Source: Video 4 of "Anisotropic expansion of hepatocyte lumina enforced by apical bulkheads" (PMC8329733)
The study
The authors isolate Dlk1+ hepatoblasts (embryonic liver progenitors) from mouse embryos, let them differentiate into hepatocytes in culture, and study how neighbouring cells form bile canaliculi, the narrow lumina enclosed by the apical membranes of adjacent hepatocytes.

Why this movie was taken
It is part of the basic live-imaging description of lumen formation in this culture; no siRNA or drug treatment is stated for it. The cells express LifeAct-EGFP, which labels F-actin; F-actin is enriched at the apical membrane lining the lumina. Two panels show the same field: left, brightfield; right, LifeAct-GFP (green). According to the methods, such movies were taken on an epifluorescence microscope (20× objective, 37°C, 5% CO2), starting on day 3 of culture. Images are 10 min apart and the movie covers 35 h, played at 12,000× normal speed. No clock is printed. Scale bar 10 µm.

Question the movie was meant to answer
How do the shape and size of a lumen between neighbouring cells, and the actin signal around it, change over time, if at all?

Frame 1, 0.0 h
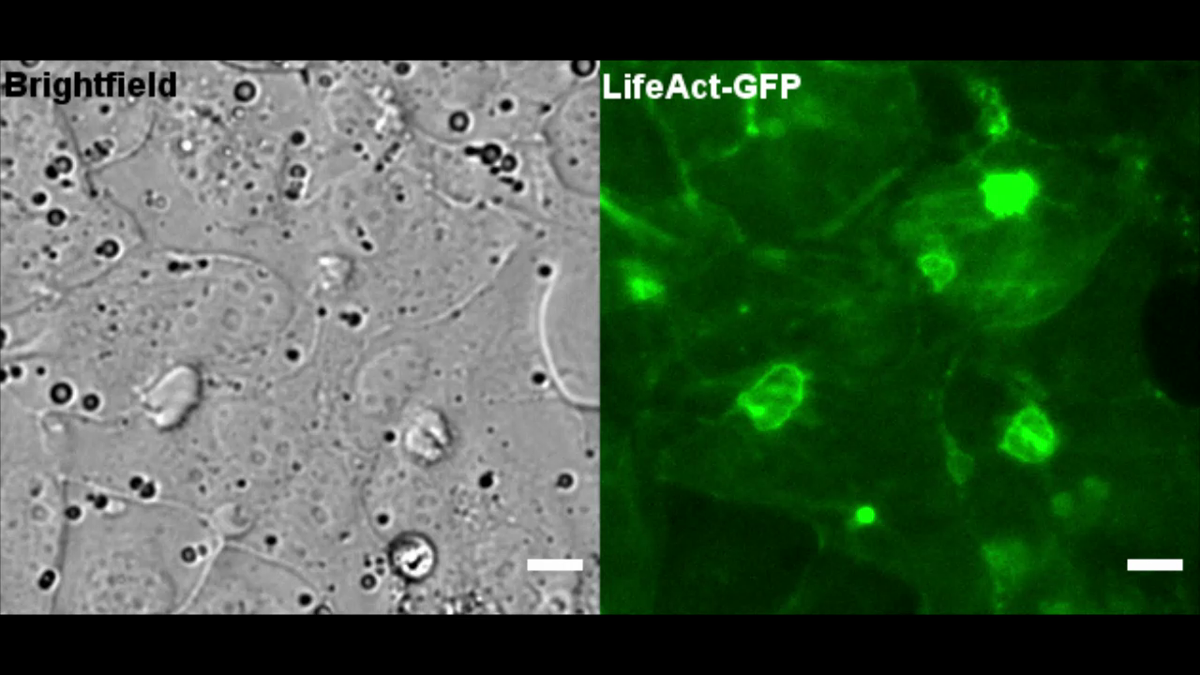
These cells are hepatoblast-derived hepatocytes, and by day 3 of culture neighbouring cells have begun to polarise against each other. Where two hepatocytes meet, each contributes a patch of apical membrane. Tight junctions seal the patches' edges, and ion and bile-salt secretion normally draws in water, enclosing a bile canaliculus. The apical actomyosin cortex beneath that membrane carries microvilli and resists luminal pressure, so lumen shape should reflect a balance among secretion, leakage through junctions, cortical tension and membrane supply. In liver, canaliculi elongate into branching tubes; the film asks whether these lumina grow, reshape or shrink, and whether their actin changes with them.

Several compact lumina already exist. Three have LifeAct-marked F-actin rims matching refractile pockets in brightfield, from roughly 6 to 12 µm across. Their outlines are irregular and lobed rather than smoothly round, and actin bands cross their interiors, perhaps folds or ingrowths of apical membrane seen in projection, since epifluorescence blurs depth. Weaker fibres in the surrounding cells are probably basal stress fibres. One very intense, saturated actin mass has no clear brightfield pocket, so I can't yet call it a lumen. A single frame cannot show whether any lumen is expanding or contracting.

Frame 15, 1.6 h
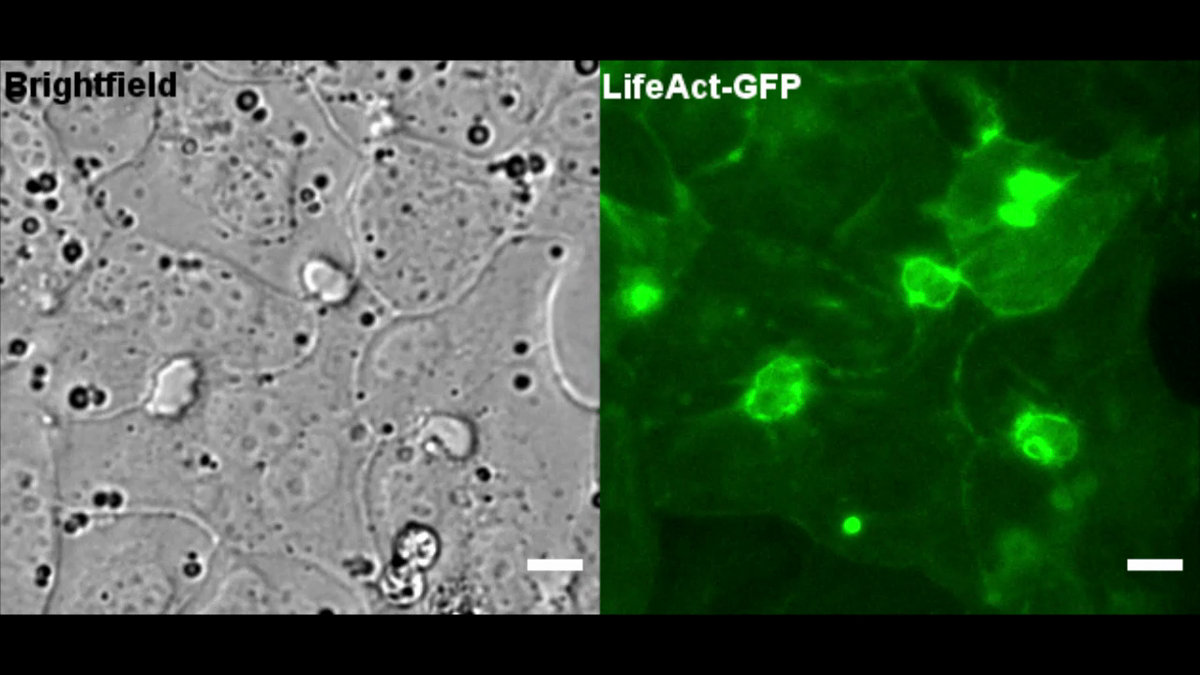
Two of the three lumina are opening up, each in its own way. The smallest grows steadily from about 6 to 9 µm, and its crumpled pocket becomes a smooth, rounded one inside a more continuous F-actin rim. Its cells are probably secreting fluid faster than it leaks out, unfolding slack apical membrane. Growth in both channels makes a focus shift an unlikely sole cause.

The lumen on the lower right also loses its crumpled interior, but by about 1.3 h a small actin ring lies within it, matching a notch that makes the pocket crescent-shaped. A neighbouring hepatocyte is probably pushing an actin-lined bulge or bleb inward. The third lumen barely changes size; its outline becomes more compact and scalloped, so neighbouring lumina are not swelling in step.

Meanwhile the LifeAct-bright cell draws in its margin beside the smallest lumen, and its saturated actin mass divides into two lobes after 1.0 h. Cortical contraction could explain the retraction; the mass still lacks a clear pocket.

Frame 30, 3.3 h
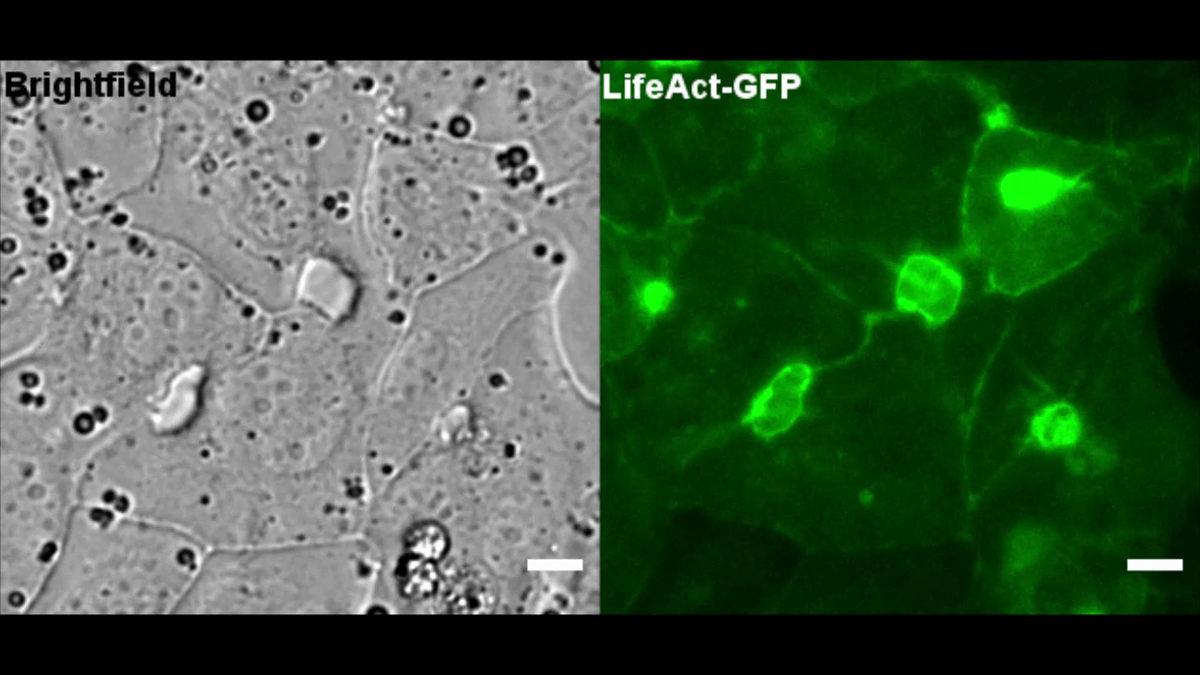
The hepatocytes are driving their lumina in opposite directions. The smallest lumen keeps filling, reaching about 11 µm with a boxy outline and a continuous F-actin rim. The LifeAct-bright cell stays tethered to it until about 2.5 h, then lets go by 2.7 h. The lumen keeps growing, so the remaining neighbours probably keep it sealed; whether the departing cell ever lined it is unclear.

The lower-right lumen is collapsing. By 2.1 h actin-lined bulges split its refractile pocket, and by 3.3 h only a small remnant is left inside a crumpled, bright actin knot of about 8 µm. Fluid loss through junctions, actomyosin contraction or continued blebbing inward could each do this; shrinkage in both channels argues against focus drift alone.

The third lumen narrows and lengthens with a smoother rim, perhaps pulled along the straightening junction that links it toward the growing one. The bright actin mass fuses again, so its two lobes were transient.

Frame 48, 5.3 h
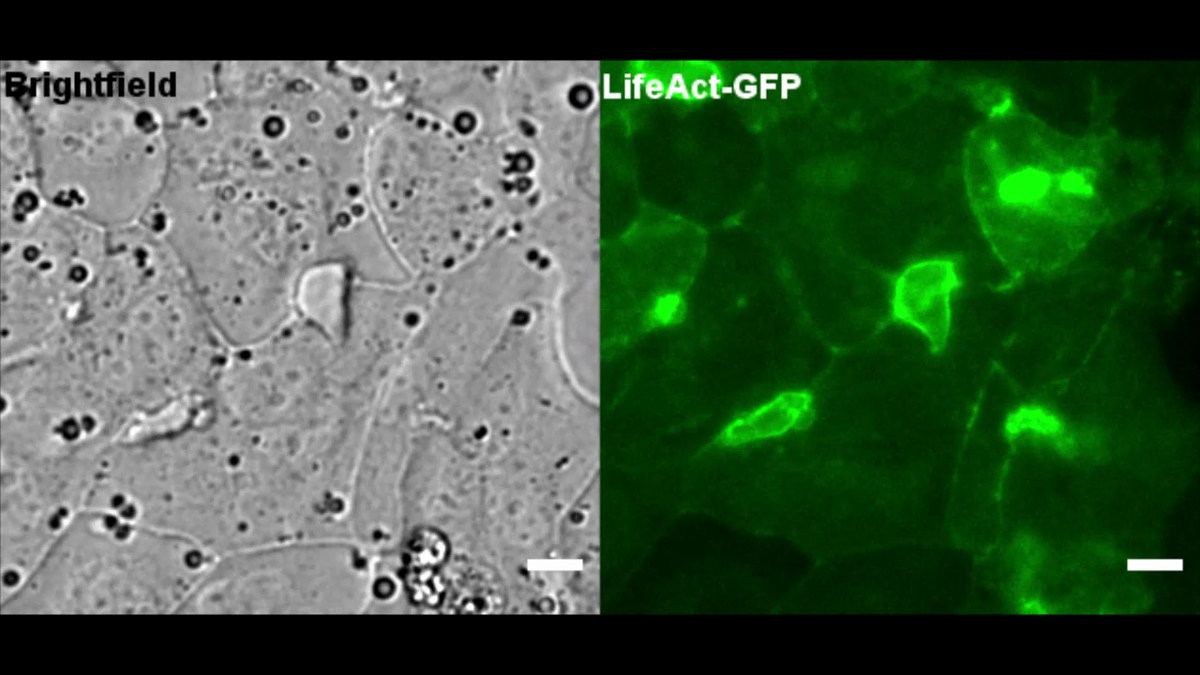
The hepatocytes are now reshaping their lumina more than inflating them. The formerly boxy lumen draws one corner into a tail from 3.6 h on, lengthening from about 13 to 17 µm at nearly constant width. Its lower-left wall turns concave and LifeAct thickens at the opposite corner, where a cell-cell border meets it. Pressure alone would round it, so uneven cortical or junctional tension is probably deforming it.

The third lumen stretches to about 20 µm and thins, while its brightfield pocket becomes narrow and rough, suggesting fluid loss. Its far tip advances away from the linking junction, so my earlier idea of a pull along that junction cannot be the whole story.

The lower-right collapse is not one-way: the pocket partly reopens around 4.6 h, then is almost gone by 5.3 h, leaving a dense F-actin cap. Brief refilling followed by leakage or contraction fits; F-actin persists without a clear cavity. In the LifeAct-bright cell, the actin mass separates again into two lobes.

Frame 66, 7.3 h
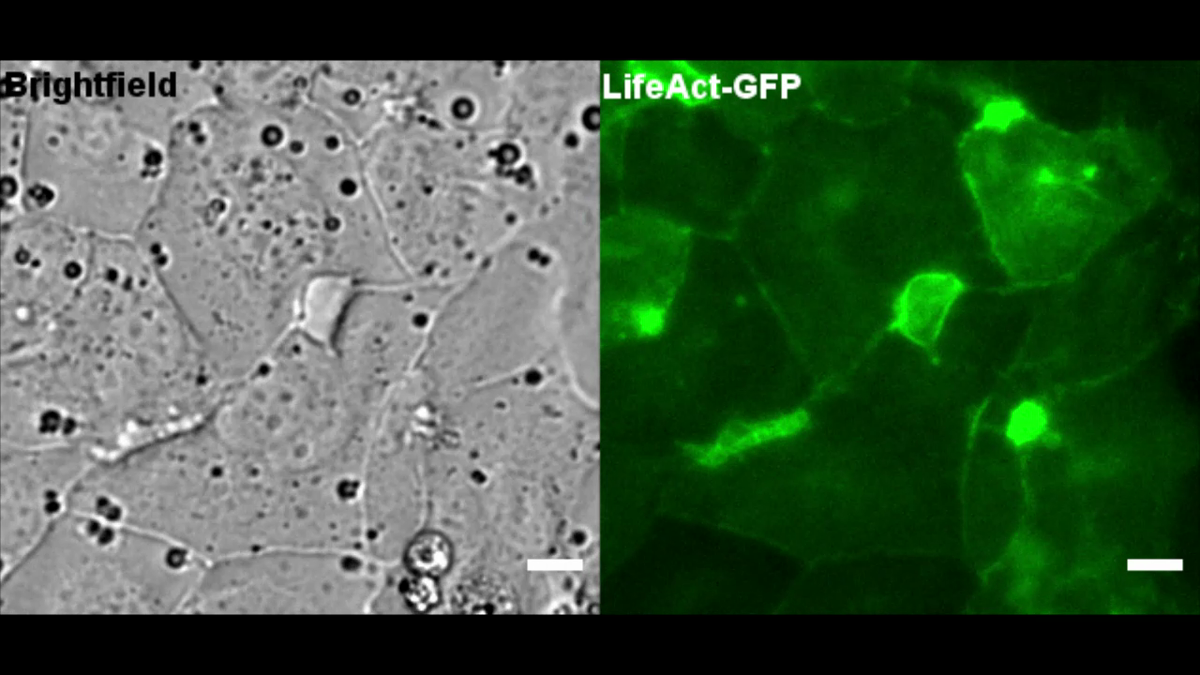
The hepatocytes' lumina keep diverging. The third lumen is losing its open cavity while stretching from about 20 to 25 µm along the cell border: its refractile pocket thins into a rough, beaded line, and its two actin walls nearly meet. Fluid loss with continued border tension would fit; pinching into small pockets, or actin-lined folds reaching across, is possible but unresolved. In the lower-right lumen, the F-actin cap condenses into a dense ball by 5.9 h and stays there, beside only a small refractile cluster, suggesting a persistent apical actin focus.

The central lumen holds its fluid, but its deformation moves rather than simply relaxing. Its lower-left wall straightens and its tail narrows to a thin actin spike, while the opposite wall buckles inward between two pointed corners at 6.6-7.0 h and only partly straightens by 7.3 h. Uneven pull from neighbouring cells is therefore still outweighing the rounding effect of pressure.

In the LifeAct-bright cell, the saturated mass dwindles to two spots as an actin focus at its upper border enlarges beside refractile material. Actin may be redistributing toward a new apical site, though transfer isn't shown. The cell border between this cell and the central lumen, already visible in brightfield, gains F-actin by 7.3 h.

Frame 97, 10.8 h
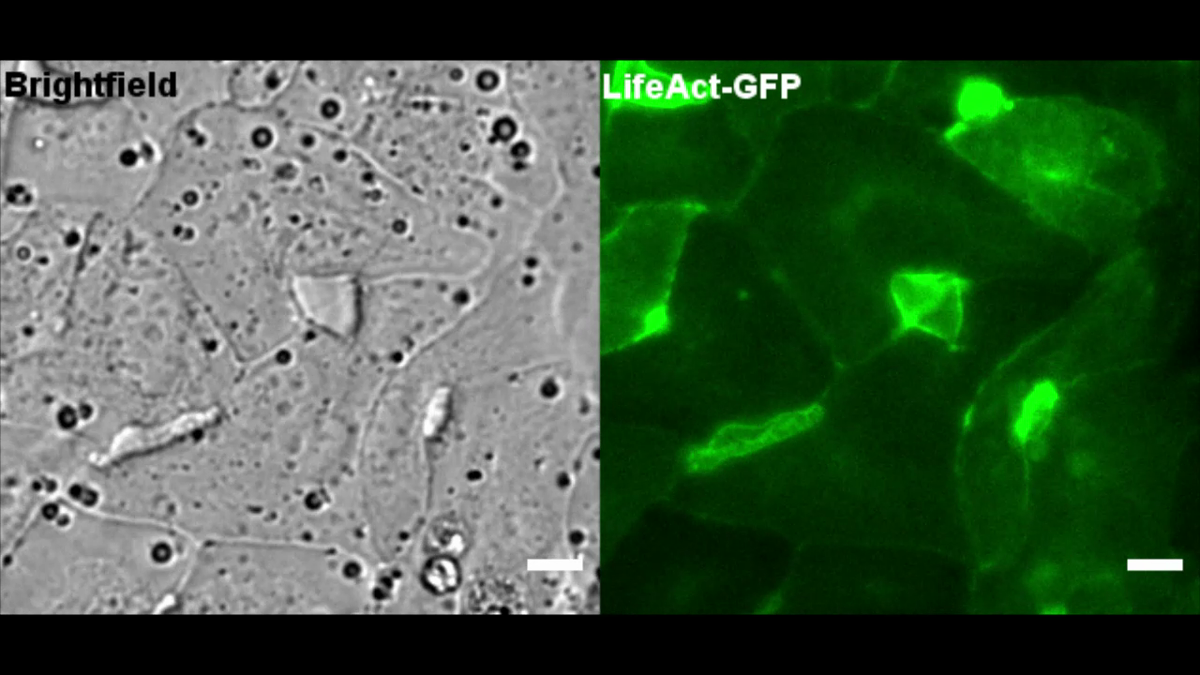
The hepatocytes are now refilling the two lumina that had nearly closed. In the lower-right lumen, the dense actin ball loosens, with a compact refractile pocket beside it by 8.4 h. By 10.8 h a smooth cavity about 10 µm long lies along the cell border with F-actin alongside. This supports a retained apical site, where renewed secretion or tighter junctions could let fluid build up again.

The third lumen stays about 25 µm long and refills unevenly. From 8.1 to 8.8 h short F-actin bars cross it between the two walls, alternating with its refractile beads. By 10.8 h one half has opened into a smooth pocket beneath an arched wall, while the half toward the central lumen is still beaded. The bars may be apical bulkheads, membrane folds that in similar cultures carry actomyosin across the canaliculus and hold opposite walls together (PMC9930133), but no junction marker identifies them here.

The central lumen becomes angular rather than rounder, with pointed corners where cell borders pull or anchor it. From about 9.6 h, LifeAct-bright bands cross from its lower-left corner, perhaps an apical fold or a contractile bundle in its roof or floor.

The LifeAct-bright cell draws its lower margin away again, and F-actin on the border to the central lumen fades. Its internal spots give way to a diffuse streak while the upper focus swells to about 9 µm.

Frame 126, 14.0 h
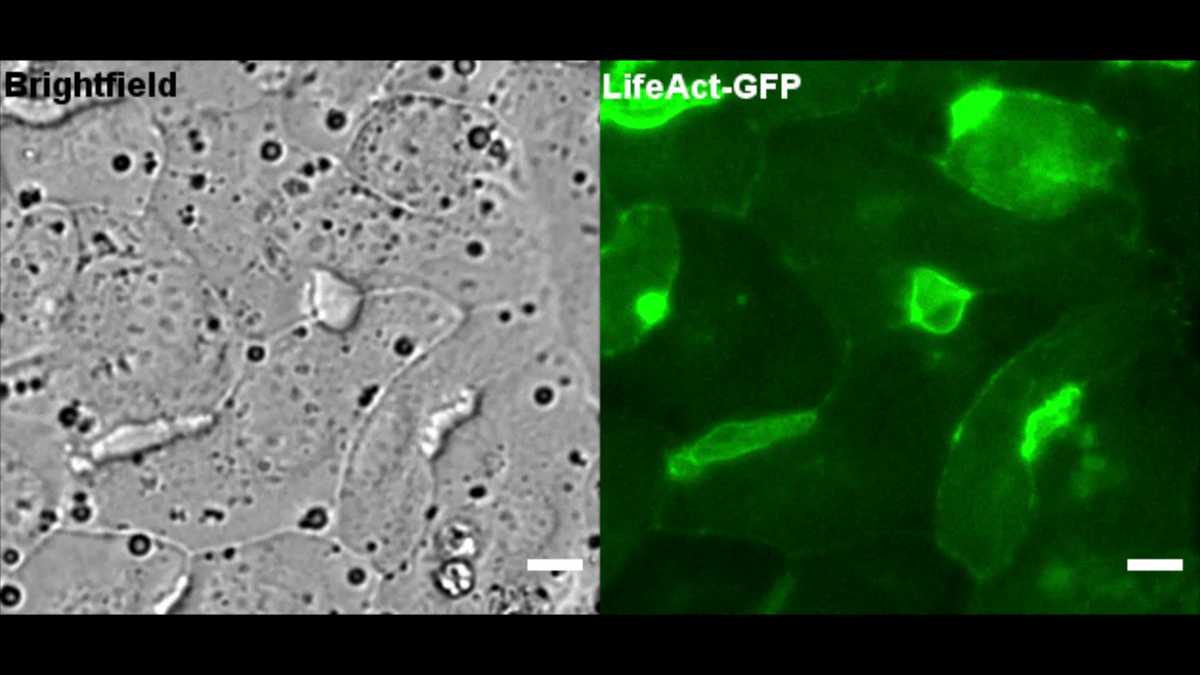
The central lumen is now venting part of its contents, twice. Still angular at 11.8 h, by 12.0 h it is smaller and rounded, with two refractile droplets of about 4-5 µm beside its wall; they fade by 12.5 h as the lumen refills. At 12.7 h LifeAct brightens along the right and lower walls, and by 12.8 h the lumen has shrunk again next to a single 6 µm droplet, nearly gone by 13.5 h. The second sequence fits a brief cortical contraction driving fluid out through bulging apical membrane; no actin burst is caught just before the first.

The droplets lie inside the outline of one neighbour, off the cell borders, which favours vesicles or herniations into that cell over leakage through a junction. They carry little LifeAct, but that neighbour is also the dimmer cell, so their membrane need not lack actin. In other hepatocyte cultures, canaliculi cycle through swelling, vesicle budding and collapse under high bile pressure (PMC10481669). Here the lumen recovers to about 12 µm with a rounded, actin-lined lower wall, so it resealed.

The lower-right lumen lengthens from about 10 to 16 µm but becomes kinked and lobed, its F-actin following. The third keeps its length, gaining a small actin ring at its far tip, perhaps a side pocket.

The LifeAct-bright cell withdraws its pointed side and becomes oval, keeping its upper actin focus.

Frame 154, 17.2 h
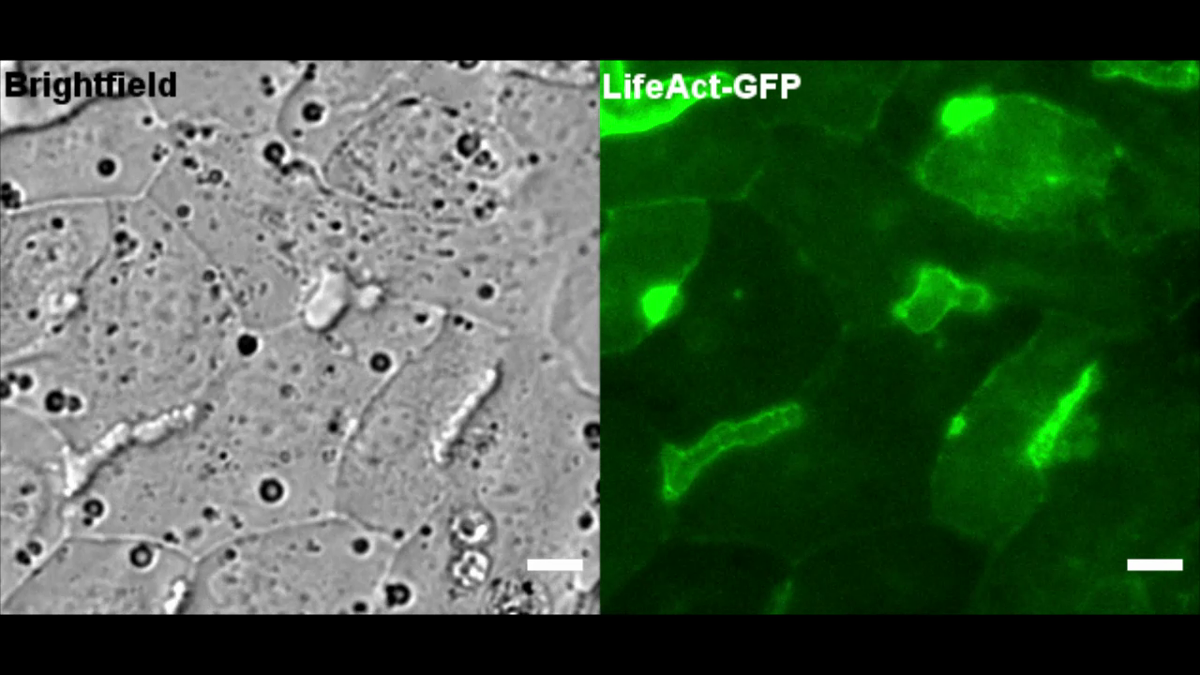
The hepatocytes around the central lumen are venting it repeatedly. It refills into a tight, boxy pocket by 14.8 h. At 15.0 h it has abruptly shrunk, its lower-right part is packed with saturating LifeAct, and crumpled refractile material lies just outside. By 15.1 h the rim is thin again and a round, LifeAct-poor droplet of about 5-6 µm sits there. The actin burst thus comes with or just before the droplet, so contraction expelling fluid is a better fit than repair afterwards, though folded membrane could add to the brightness. Untreated hepatocytes in other cultures show spontaneous myosin-dependent contractions of their canaliculi (PMC4867683).

The droplet dwindles by 16.2 h. A second appears at 16.4 h, about 6 µm wide, beside a smaller main chamber, and is almost gone by 17.2 h. No actin burst is seen with it, though one shorter than the 10 min sampling could be missed. The droplets' fate is unseen. The lumen's right corner has meanwhile grown into a necked, actin-lined side pocket of about 5 µm, unlike the droplets.

The lower-right lumen straightens into a slit about 19 µm long, more like a canaliculus. The third keeps its length but turns scalloped. Its tip ring gives way to a triangular end where cell borders meet, so that pocket probably merged.

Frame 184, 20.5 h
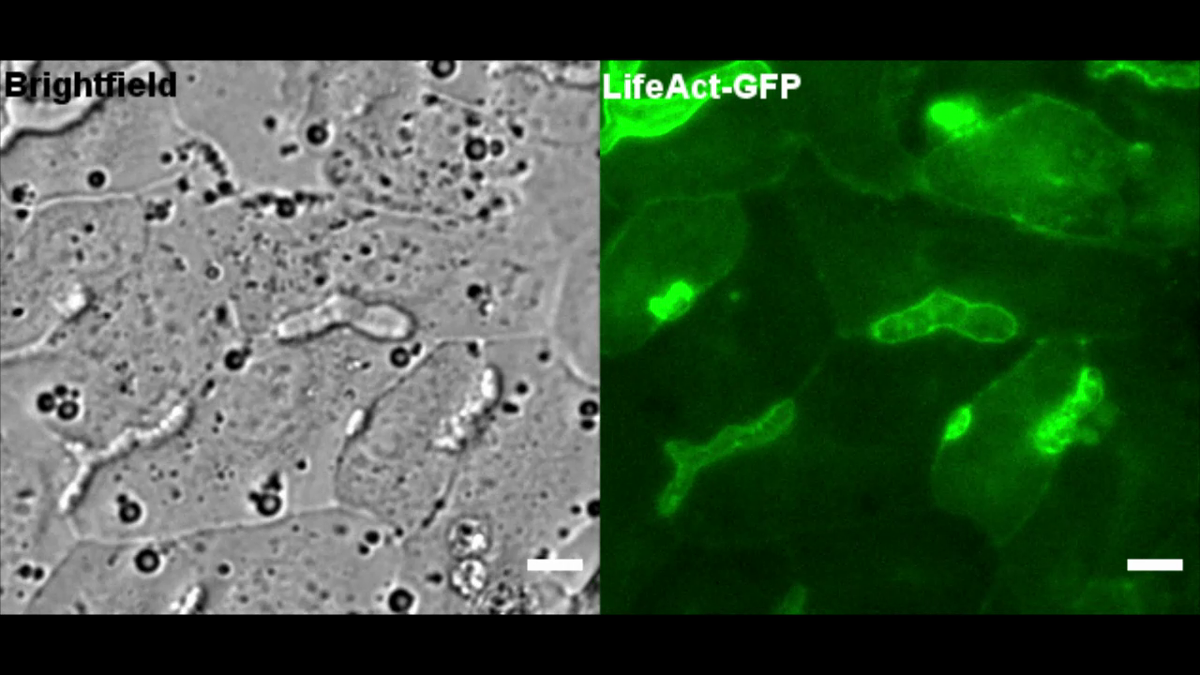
The hepatocytes vent the central lumen again and turn it into an elongated canaliculus. F-actin surges along its lower wall at 18.2 h while the chamber is still full. By 18.4 h the wall is thin again, the main chamber is narrower and a refractile droplet of about 5 µm lies in the neighbouring cell, disappearing by 19.1 h. As before, the burst precedes the droplet, supporting local contraction as the force that expels fluid, though contraction itself is not measured.

The actin-lined side pocket swells afterwards, so some fluid may also move sideways. A bright actin partition marks the neck until 20.0 h, then fades by 20.5 h, leaving one outline about 27 µm long with only a waist; the chambers have probably become more openly continuous. Meanwhile narrow F-actin bands appear across the left chamber by 20.2-20.5 h, with matching segments in brightfield. Bulkhead-like cross-links would let this arm lengthen without rounding.

A small actin spot on the left border of the lower-right cell opens into a ring, then a spindle-shaped, refractile lumen about 7 µm long: probably a new apical site filling with fluid.

The lower-right slit reverses its straightening, broadening at its lower end into folded actin around a beaded pocket. The third lumen's triangular end narrows and forks, suggesting fluid loss.

